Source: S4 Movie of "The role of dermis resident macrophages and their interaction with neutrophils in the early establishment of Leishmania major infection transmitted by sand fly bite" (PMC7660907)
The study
The authors let infected Phlebotomus duboscqi sand flies bite the ears of mice, then use flow cytometry and intravital confocal microscopy of the skin to examine which phagocytes the parasites are associated with.

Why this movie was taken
It images one high dose transmission site (many parasites deposited) in the ear dermis of a living, anaesthetised LysM-GFP mouse, 2 days after the bite. Labels in the frames: PMNs (neutrophils, LysM-GFP) green; parasites (RFP L. major Ryan strain) red; blood vessels (injected anti-CD31) blue; parasites colocalized with neutrophils magenta; non-colocalized parasites cyan. The last two categories are computed in Imaris; lines are tracks. Two rectangular boxes, upper and lower, appear over the field in some frames. The methods give z stacks of 6-8 planes about every 45 s, for 1 to 6 h; this movie's exact duration and scale are not stated. The file appears edited, with text labels and channels shown separately in places.

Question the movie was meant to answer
How are the parasites distributed relative to neutrophils in different areas of the site, and does this change during imaging?

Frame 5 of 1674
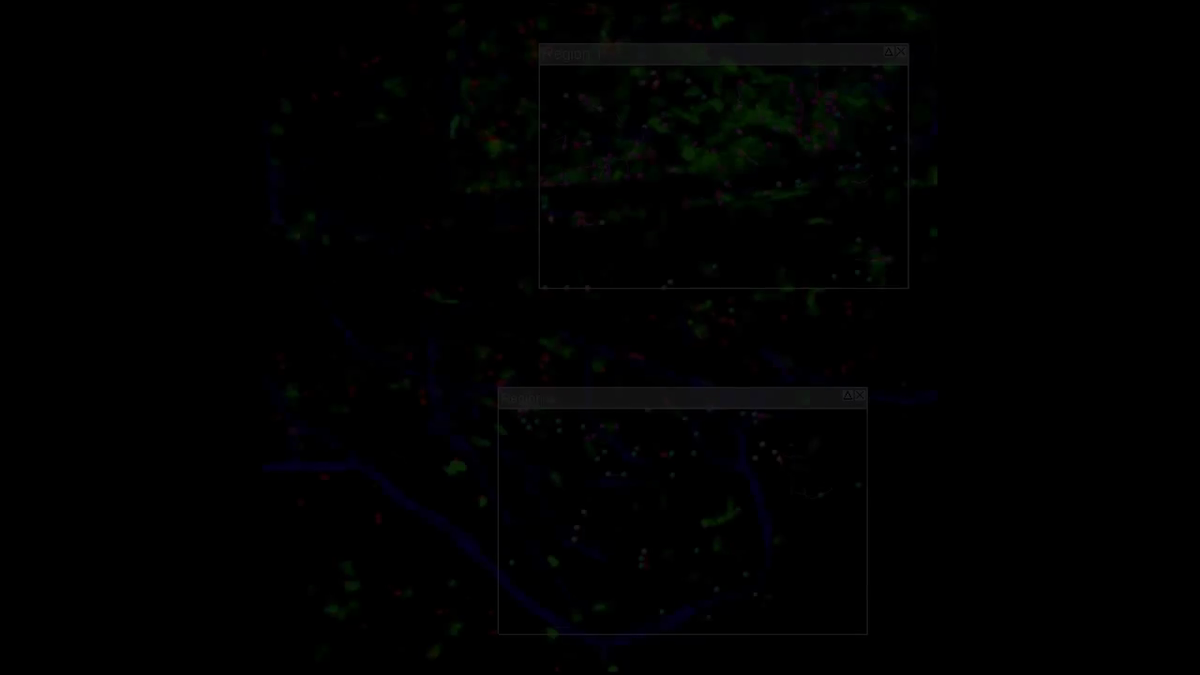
This is living ear dermis two days after infected sand flies fed there, where the mouse's phagocytes meet newly deposited Leishmania major. In other work, the bite wound draws neutrophils out of dermal vessels within hours, and they swarm around the damage and engulf parasites. Many parasites survive this uptake and later reside in macrophages and monocytes, while dermis-resident macrophages can also take them up directly. The movie asks whether parasites lie with neutrophils equally across the site, and whether that changes. Colocalization means overlapping signal, so it cannot alone prove engulfment, and LysM-GFP can also mark monocytes and macrophages, usually more dimly.

The infiltrate is already uneven. In the upper boxed region, LysM-GFP cells crowd into merging patches with parasites among them, probably a persisting neutrophil focus around bite damage. In the lower region, bordered and crossed by CD31-labelled vessels, GFP cells are few and separate, yet many marked parasites are scattered, mostly apart from them. Parasites there may be free or inside unlabelled cells such as resident macrophages; this frame cannot distinguish these. The picture is still very dark, apparently fading in, so weak signal here does not mean few cells, and motion cannot yet be judged.

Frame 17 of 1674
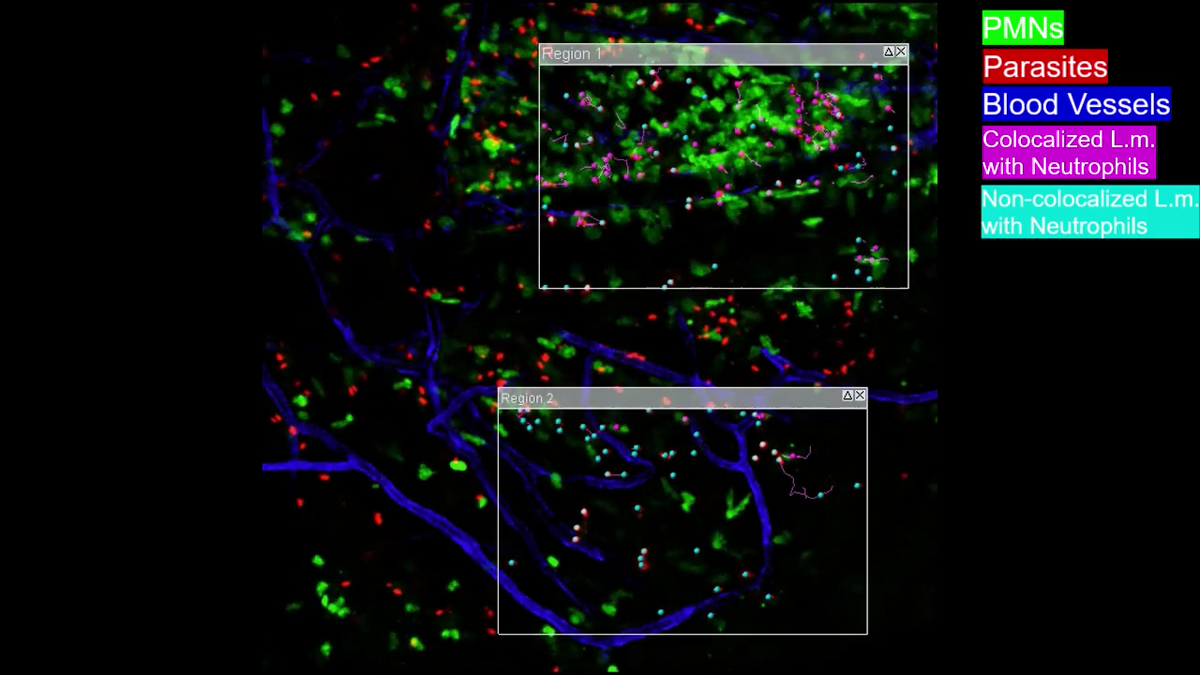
The infection site shows no resolvable biological change over this interval; the brightening is the movie's fade-in, but it now exposes the contrast between regions. In Region 1, where LysM-GFP cells merge into dense patches, many parasites are classed as colocalized with neutrophils, with non-colocalized ones mainly where the infiltrate thins. In Region 2, within a branching CD31-labelled network, most parasites are classed as non-colocalized and lie among scattered GFP cells. Nearby vessels alone therefore do not predict neutrophil accumulation; local bite damage is a likelier attractant, though no damage marker is shown.

The tracks belong mostly to colocalized parasites: many in Region 1 have short branching or winding paths, and one long path crosses part of Region 2 beyond the vessel loop. Motile neutrophils may be carrying those parasites, although crowding could produce chance overlap or tracking errors. The tracks appear only in the colocalized class's style, so their absence from most Region 2 parasites does not show that those parasites stay still.

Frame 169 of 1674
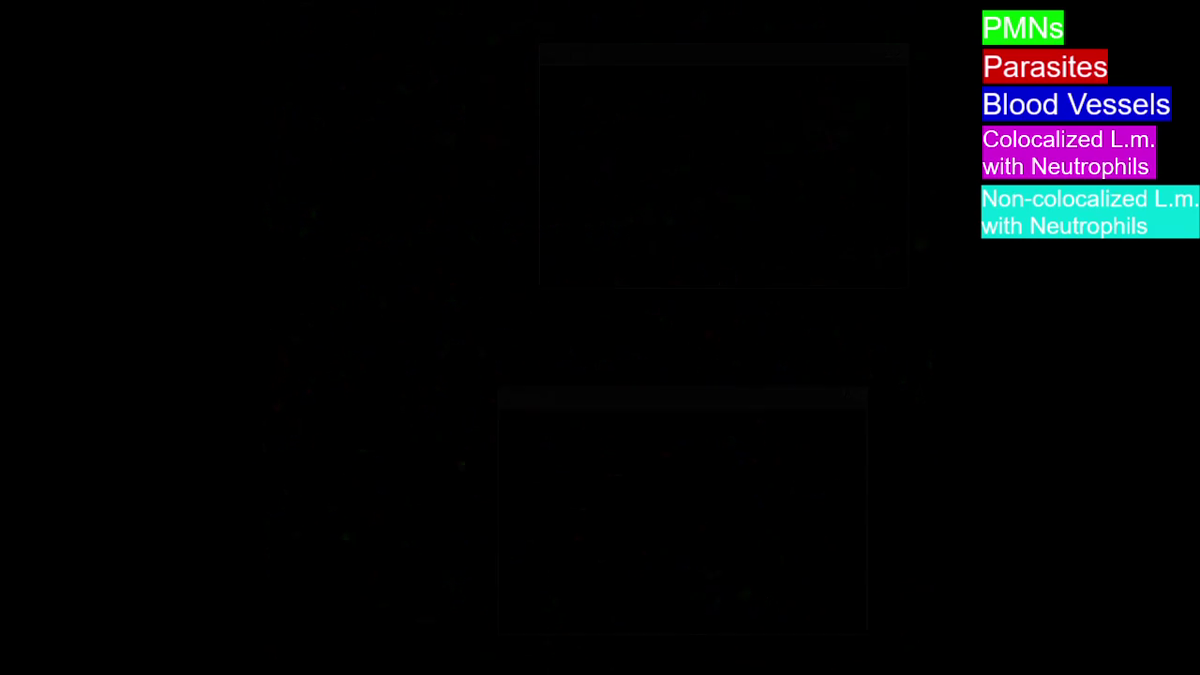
Over this imaging run, LysM-GFP cells keep rearranging while most parasites in Region 2 hold their places, which suggests that those parasites sit in sessile hosts, probably resident macrophages, although these cells are unlabelled. Just below Region 1, GFP cells mingle with a parasite cluster, then become sparse there while the cluster persists. Neutrophils can apparently pass among parasites without carrying most of them away. The clear exception is on Region 2's long track, where a colocalized parasite travels past stationary ones early in the run, as if inside a motile neutrophil.

In Region 1, the densest infiltrate keeps many colocalized parasites, while toward the thinning side several become classed as non-colocalized. Neutrophils may be dispersing, dying or releasing parasites, but GFP dims widely and CD31 fades almost completely while many RFP parasites stay visible, so bleaching could lower measured colocalization and does not imply vessel loss. The final blackout is an edit.

The tracks look the same from beginning to end, so they probably summarise whole-run paths rather than movement up to each moment.

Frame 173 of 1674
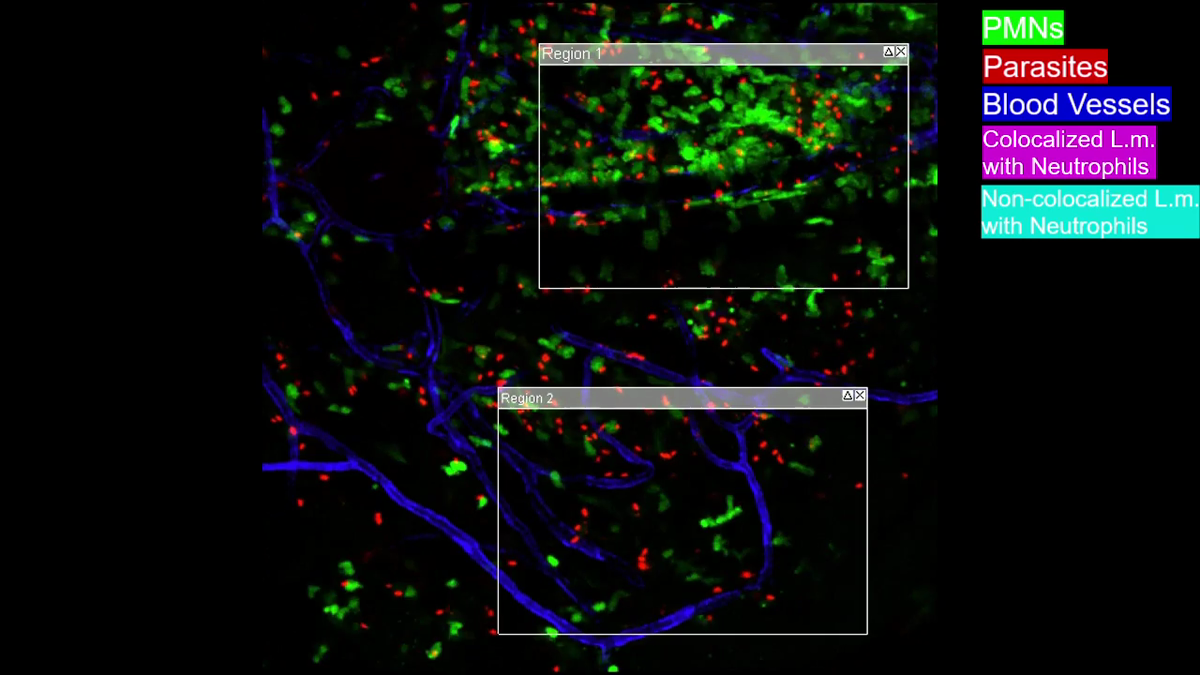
The infection site has not recovered or re-vascularised; the movie appears to restart its time course without the classification overlay. CD31-labelled vessels are strong again, and GFP cells once more mingle with the parasite cluster below Region 1.

The raw signals support the regional contrast. In Region 1, many RFP parasites lie within or against crowded LysM-GFP cells, some with mixed signal consistent with uptake, though overlap in depth could look the same. Others sit in gaps between cells, so even a dense infiltrate does not hold every parasite. Elongated GFP cells align beside a thin vessel, probably guided by the vessel wall or matrix, or perhaps inside it.

In Region 2, most parasites lack GFP overlap, and several lie close to vessels. In other work, dermal macrophages often occupy perivascular sites, making them plausible unlabelled hosts. The line of parasites in the dense infiltrate could follow tissue structure, or be one object moving during the z stack.

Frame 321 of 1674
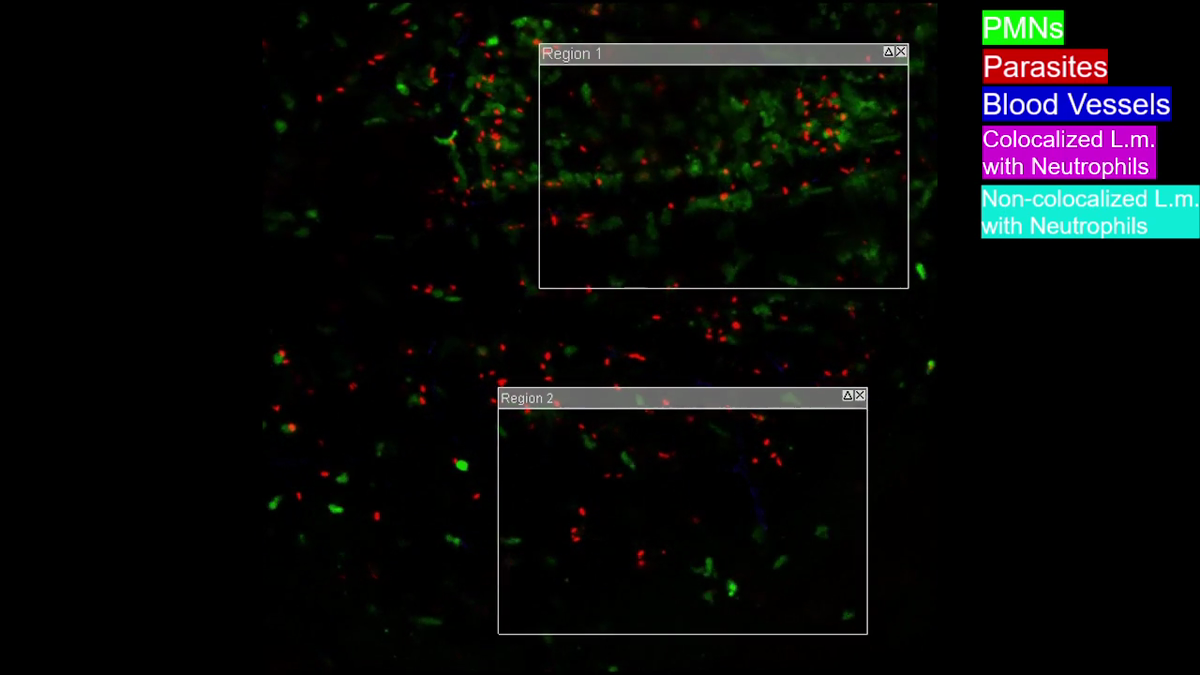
Parasites and LysM-GFP cells are behaving as two populations with very different mobility. In the cluster just below Region 1, GFP cells crawl over and between the parasites early on, then become scarce while the parasites keep nearly the same arrangement; many in Region 2 also stay put. This fits parasites held in sessile, unlabelled hosts, probably dermal macrophages, though free parasites trapped in matrix would look similar.

One neutrophil shows the alternative. Beyond the vessel fork in Region 2, a GFP cell with RFP inside it crosses a short chain of fixed parasites, then crawls away with its RFP cargo while the chain stays complete. Carriage therefore occurs, but contact alone does not pick up its neighbours.

In Region 1, GFP cells keep regrouping, yet the parasite-rich focus persists among them. Its column of parasites survives with modest rearrangement, so my earlier idea of one object smeared during a z stack is unlikely. A GFP clump also lingers around a parasite by the thin vessel, suggesting sustained contact or uptake.

GFP and CD31 dim gradually but unevenly, consistent with bleaching plus some change in imaged depth, so neutrophil loss cannot be measured from brightness.

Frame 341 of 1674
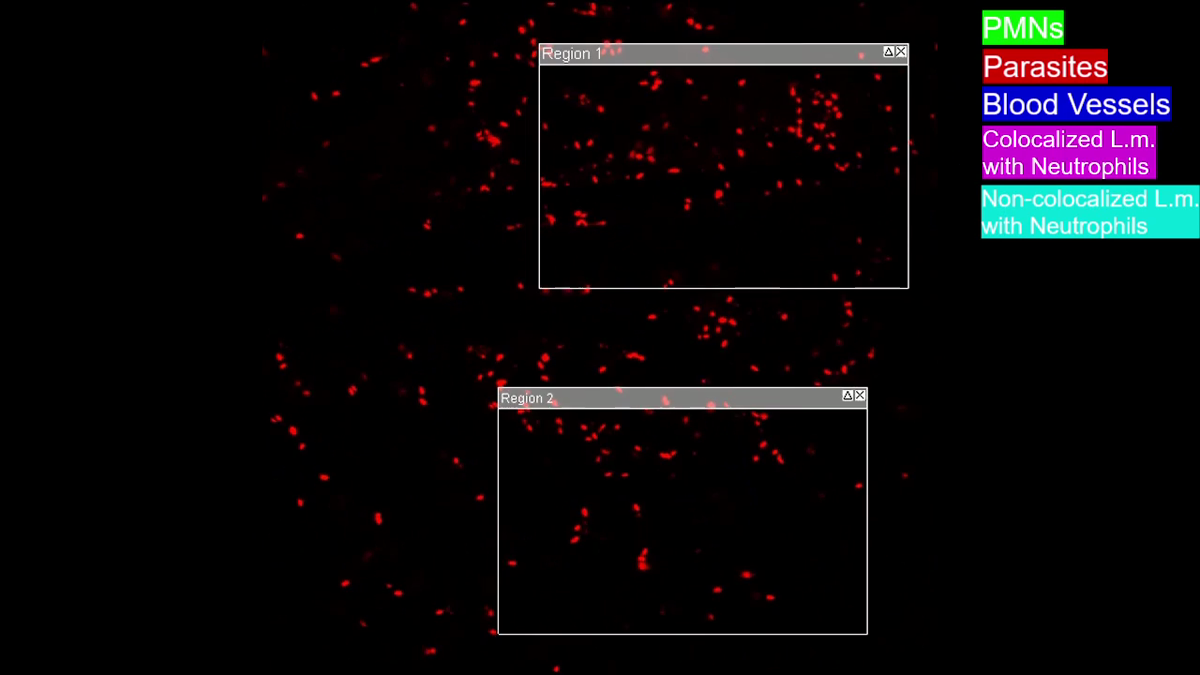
The parasites now appear alone, because the movie fades out and apparently restarts with only the RFP signal; the neutrophils and vessels have not left the tissue. Without the host cells, L. major is seen across the whole site, dense in the Region 1 focus but also in the cluster below it, through Region 2 and out to the margins. Parasite spread therefore extends well beyond the dense neutrophil infiltrate, perhaps through deposition at several probing points or later carriage by host cells.

Comparing this apparent start with the preceding end, the Region 1 column, the cluster below it and several parasites in mid-Region 2 keep similar positions, supporting sessile hosts or trapping. However, parasites in the lower part of Region 2 and along the nearby margin are absent or much fainter at the end. My earlier emphasis on parasites staying put and visible was too broad: some probably moved, left the imaged depth, or lost RFP signal.

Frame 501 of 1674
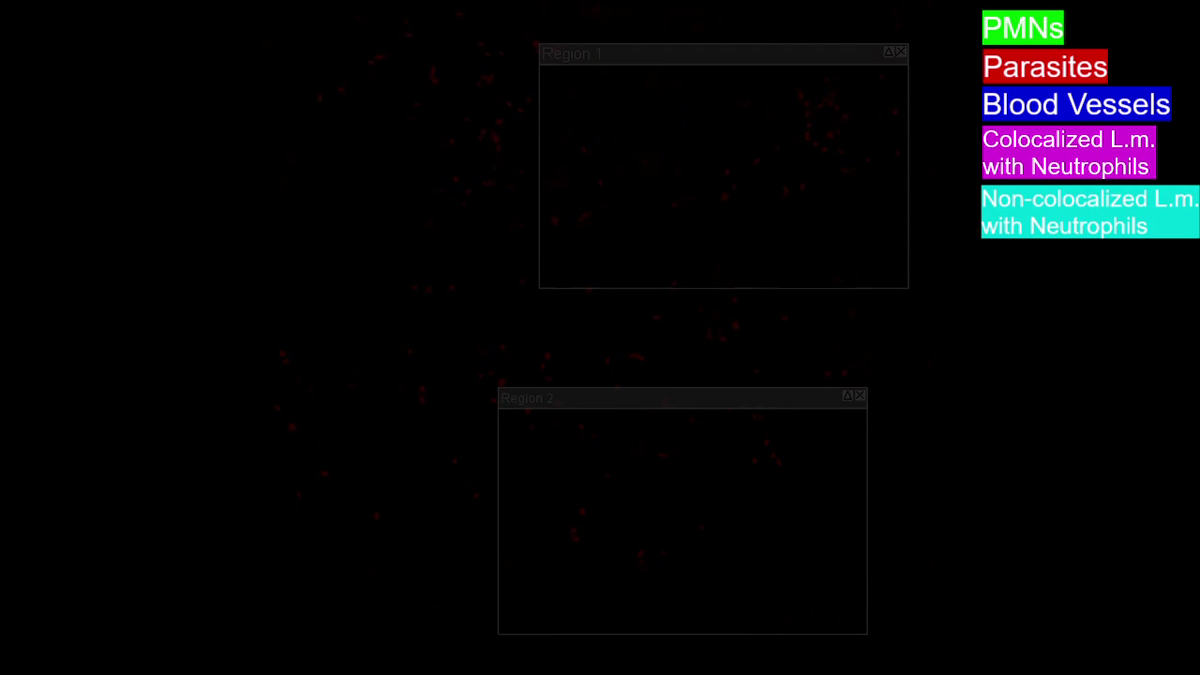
L. major remains anchored in the dermis wherever its RFP stays visible in this parasite-only replay. About 70% of the parasites present at the start are still within roughly a parasite's width of their place at mid-run. The cluster just below Region 1, most of the Region 1 column and the short chains in mid-Region 2 keep nearly the same neighbours. None of these groups disperses as actively swimming promastigotes would. Sessile hosts such as dermal macrophages fit best, and by day 2 many parasites are probably intracellular and becoming non-motile amastigotes, although neither host nor stage is visible here. One dim RFP parasite in Region 2 does travel, passing the fixed chain beyond the vessel fork and moving on, which matches the one seen inside a GFP cell.

The losses are gradual and regional. Fewer than half of the starting parasites can be found in place at the end: lower Region 2 fades largely in place, and a group at the top of Region 1 softens into a faint haze. Mid-Region 1 drops to fewer than half its visible parasites, while the tissue beside Region 1 gains several. A tilt or change in imaged depth, with some bleaching, explains this opposite change better than death or migration, though carriage by neutrophils may contribute.

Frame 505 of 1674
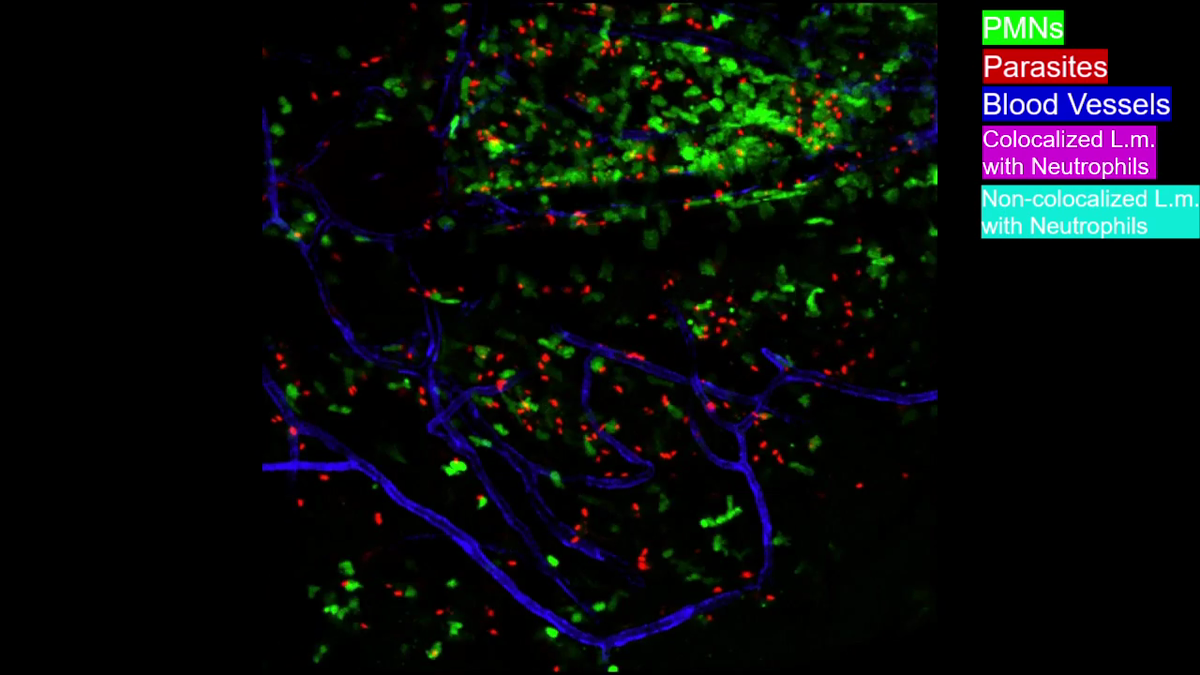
The infection site has not refilled with neutrophils and vessels; the movie appears to return to the start of imaging with all raw signals and no region boxes, so nothing here counts as recovery.

The unobstructed view shows that the dense LysM-GFP infiltrate ends sharply near a thin CD31-labelled vessel, with elongated GFP cells and some parasites aligned along it; the strip beyond holds only a few dim, blunt GFP cells. Neutrophils are probably confined or guided there by matrix or a tissue boundary, although a difference in depth could also produce the edge. Parasites lie on both sides, so their spread does not follow the infiltrate's edge.

Beyond the strip, GFP cells and parasites mingle with only occasional overlap, so proximity alone does not bring uptake. Small, round GFP bodies within the cluster below Region 1 could be fragments of dying neutrophils, which in other work are cleared by macrophages and can pass parasites to them; no such transfer is visible here.

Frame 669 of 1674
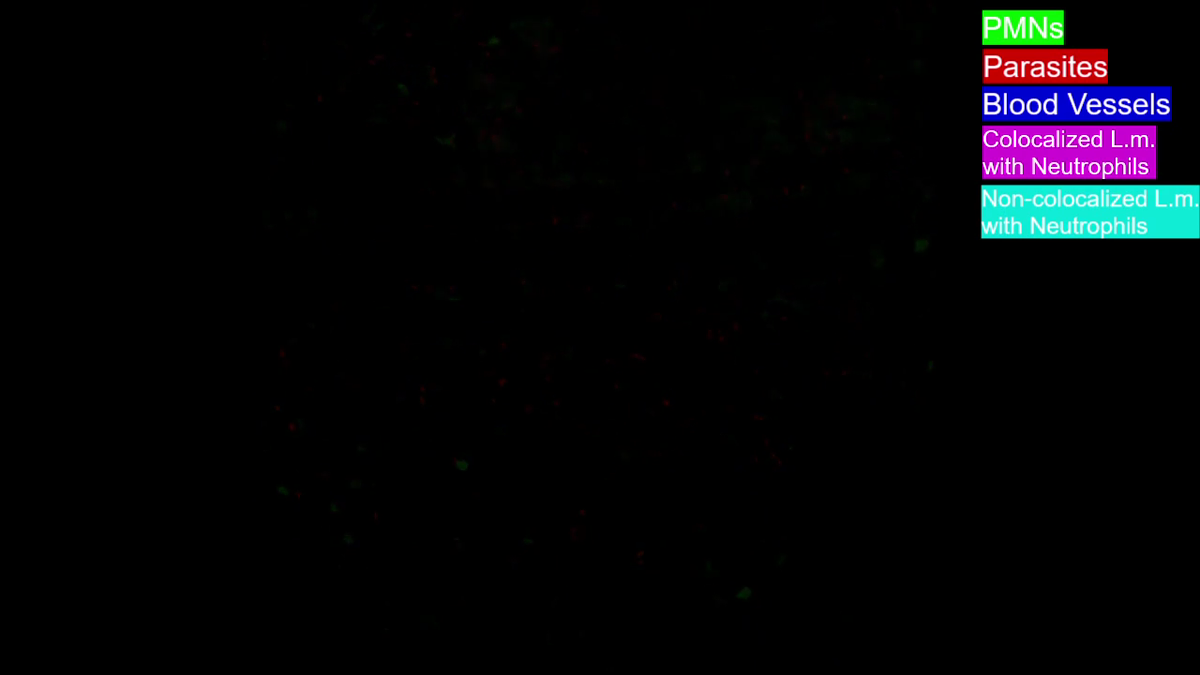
The LysM-GFP cells continue to move through the dermis past parasites that mostly stay fixed, and this unboxed replay shows both contact and carriage. Beyond the vessel fork, a GFP cell carrying RFP crosses a chain of fixed parasites and leaves with its own cargo, the chain unchanged. In the sparse strip, a bright GFP cell crawls to a parasite pair, curls around one, overlaps the other and moves off, leaving both. A dimmer GFP body stays beside the pair, possibly a LysM-dim host or a neutrophil remnant. The infiltrate's edge is thus permeable, and the thin vessel's boundary probably guides neutrophils more than it confines them, as I suggested earlier.

Along the vessel, the elongated GFP cells give way to a compact clump around a parasite that then persists, which could be a small local swarm or sustained uptake. At the cluster below Region 1, GFP cells thin out, but dim ones are among the parasites again late in the run: they come and go while the parasites hold their arrangement.

Small round GFP bodies barely move for most of the run, probably dying neutrophils or their remnants. Vessel and GFP dimming fits bleaching, and the final darkness is a fade-out.

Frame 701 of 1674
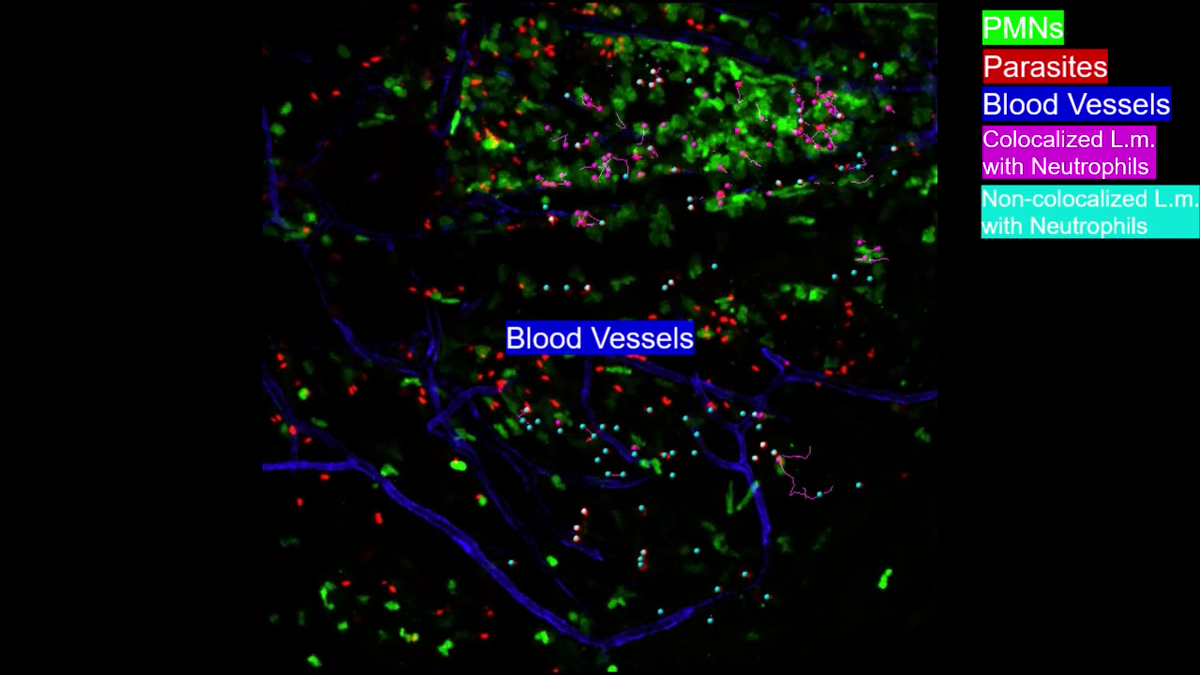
The infection site is in the early part of the same run again, replayed with the parasite classification but no boxes, so the returning signal is not new recruitment. The LysM-GFP infiltrate remodels quickly: patches within the dense focus break up and regroup, opening gaps between cells. Beside the thin vessel, elongated GFP cells give way to a broader clump around parasites classed as colocalized. That agrees with the sustained contact or uptake suggested earlier, although one neutrophil could be lying over a parasite.

GFP cells also change shape and place around the cluster below Region 1 while its parasites barely shift, fitting sessile hosts or trapping. The cluster carries no class marks, so the classification samples the two regions and cannot give a site-wide fraction. In Region 2, non-colocalized parasites still predominate among CD31-labelled vessels. The long colocalized track beyond the vessel loop marks the neutrophil that carries a parasite: in this interval it moves onto the chain of fixed parasites, whose members turn briefly colocalized as it touches them.

